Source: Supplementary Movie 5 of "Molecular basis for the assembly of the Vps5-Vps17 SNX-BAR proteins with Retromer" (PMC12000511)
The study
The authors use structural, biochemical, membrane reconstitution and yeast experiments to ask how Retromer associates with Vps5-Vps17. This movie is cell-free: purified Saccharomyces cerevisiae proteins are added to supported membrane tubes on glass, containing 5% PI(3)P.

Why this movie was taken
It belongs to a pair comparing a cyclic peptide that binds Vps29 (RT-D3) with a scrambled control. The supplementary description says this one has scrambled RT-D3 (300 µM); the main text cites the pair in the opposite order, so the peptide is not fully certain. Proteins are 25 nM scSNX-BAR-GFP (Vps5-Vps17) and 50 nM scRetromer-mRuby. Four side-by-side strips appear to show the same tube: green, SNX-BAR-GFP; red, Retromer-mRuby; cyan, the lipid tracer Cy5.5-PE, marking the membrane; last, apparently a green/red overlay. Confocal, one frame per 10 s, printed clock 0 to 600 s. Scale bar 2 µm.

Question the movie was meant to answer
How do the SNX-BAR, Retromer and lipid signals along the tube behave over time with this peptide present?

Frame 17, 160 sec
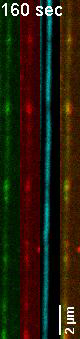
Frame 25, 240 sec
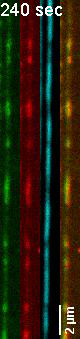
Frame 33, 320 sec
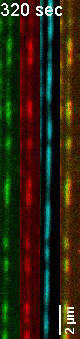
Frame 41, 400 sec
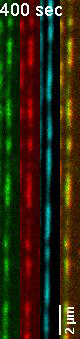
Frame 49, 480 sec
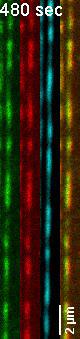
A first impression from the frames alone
Retromer fills the gap between two merging coats before Vps5-Vps17 does. Seen: at about 300-320 s Retromer across the gap is close to its level at the foci, while SNX-BAR still has two peaks. SNX-BAR fills in by about 370 s. Established: Retromer is normally thought to sit on the SNX-BAR layer and follow it. Inference: Retromer may reach across from neighbouring coats and recruit or trap dimers beneath it, so Retromer would drive coat fusion and not merely decorate it. Alternatives are broader blur in the longer-wavelength channel, higher Retromer background that makes the gap look fuller, and display saturation.

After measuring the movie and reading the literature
No clear Retromer-first filling between merging coats
In one of two places where neighbouring protein coats merge on a membrane tube, the Retromer signal looks fuller than its partner's, but the difference never closes and is no larger than ordinary variation along the tube, so it does not show Retromer arriving first.

First what counts against the finding: of two merging pairs on this tube, one shows the fuller Retromer gap and one does not; the deciding experiments (fluorophore swap, raw data with beads, Retromer mutants) cannot be run here; and no other movie opened can test it.

On this tube Vps5-Vps17 and Retromer gather into coats that thin the membrane. The RT-D3 movie shows no discrete coats or constriction, consistent with this being the scrambled control. Two foci about 1 µm apart grow together, and the first reader proposed that Retromer crosses first.

The snapshot is in the pixels. At frames 30-33 the gap is at 0.76 of the foci for Retromer and 0.60 for SNX-BAR, without clipping, with equal lateral widths, and whichever way red is shifted within 1.5 px.

The sequence is not there. The ratios match at frames 20-25, though that part is sensitive to registration. After they separate they stay apart: the difference has no trend over frames 26-60 (0.008 per 10 frames, -0.033 to 0.048), and SNX-BAR keeps two peaks to the end. Nor is the size unusual: sliding the same measurement along coated tube gives as large a difference in 15-29% of positions from frame 30 on, though those positions overlap and include coat edges. Late on, the lower focus is as Retromer-rich as the gap, and the upper focus is green-rich.

Some measurements favour the reader. In frames 30-33 the gap's raw red/green ratio is at the 98.6th percentile of coated pixels, and red is above green in frames 27-35. Lipid depletion in this gap lies nearer Retromer. But at the second merging pair the lipid ends nearer SNX-BAR, and Retromer leads neither at growing edges nor in a gap-specific way: half-final times favour red by 0-1 frame in the gap and 1-5 at the foci.

The source paper does not measure merging gaps in what was read. Its authors state in review that the two zones extend essentially in parallel, as Fig. 6B shows, and Fig. 6D-E shows red/green balance varying along other tubes. Its model has the complex forming before coat assembly. The nearest paper opened, PMC13043683, reports variable Retromer density and SNX-BARs not linked to Retromer.

What remains is a local ratio difference at one junction, cause untested. Retromer-first bridging is unsupported, about 5%.

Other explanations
1. Retromer bridges first and recruits SNX-BAR (~5%). For: the frames 27-35 offset, the 98.6th percentile, lipid tracking at this gap. Against: 1 of 2 merging pairs, no early lead, no catch-up, unexceptional against placebo, mixed signs at coat edges; weak derivative cross-correlation puts Retromer later if anything (best r 0.43 at +4 frames). Needed tests not possible here: fluorophore swap, raw channels with beads, Retromer self-association mutants.
2. Different signal curves (~10% as main cause). At frames 30-33 coated pixels are at a median 0.80 of final in red and 0.68 in green; the red-minus-green excess is 0.26 in the gap and 0.30 and 0.16 at the foci. Fig. 6C shows red flattening earlier. Against: does not explain the local R/G peak.
3. Blur, background, saturation or misregistration (~5%). Against: background subtracted, equal widths, no clipping before frame 61, robust to ±1.5 px. Tube motion between channel scans and compression cannot be excluded.

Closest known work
Nearest opened: PMC13043683 (passages). Same assay; SNX-BAR/Retromer coats take up to twice the Retromer when it is in excess and more on wider tubes, include SNX-BARs not linked to Retromer, and Retromer is said to add driving force. Same: Retromer density is variable. Differs: compares conditions and tubes, not positions within one coat or order at a junction.
PMC12000511 (source; passages, figures, review file): same assay; says the zones extend in parallel.
PMC9108610 (passages): oligomerization background, different complex.
Not opened: Gopaldass 2023 EMBO J (title cited in a check, not found in searches), whose title already claims Retromer oligomerization drives coat assembly; Kovtun 2018 PMC6173284 (not in the open collection); PMC7990337 (search result only).
Left as new: nothing established; only an unexplained local ratio at one junction.

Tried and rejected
Blur, clipping, background, y-shift: not enough to remove the frames 30-33 difference. The early frames 20-25 difference does depend on y-shift (-0.13 to 0.22), so absence of an early lead is less secure than absence of catch-up.
Gap specificity: placebo failed to make the site exceptional.
Repeat: 308/319 merges without sustained excess; open gaps 244/264 (-0.14 to 0.00) and 308/337 (0.11±0.07, then about 0). Inside broader coats, rows 193 and 108 show brief excesses of 0.17-0.19 that fade or reverse.
Lipid tracking: closer to Retromer at the main gap, but at 308/319 late closer to SNX-BAR (-0.09±0.02), with lipid index above 1; not general.
Coat edges: Retromer offsets mixed in sign, mostly under 2 px.
Half-final times: Retromer lead 0-1 frame in the gap, 1-5 at foci.
Limits: site and windows were chosen after seeing the event; four-frame bootstraps understate error.

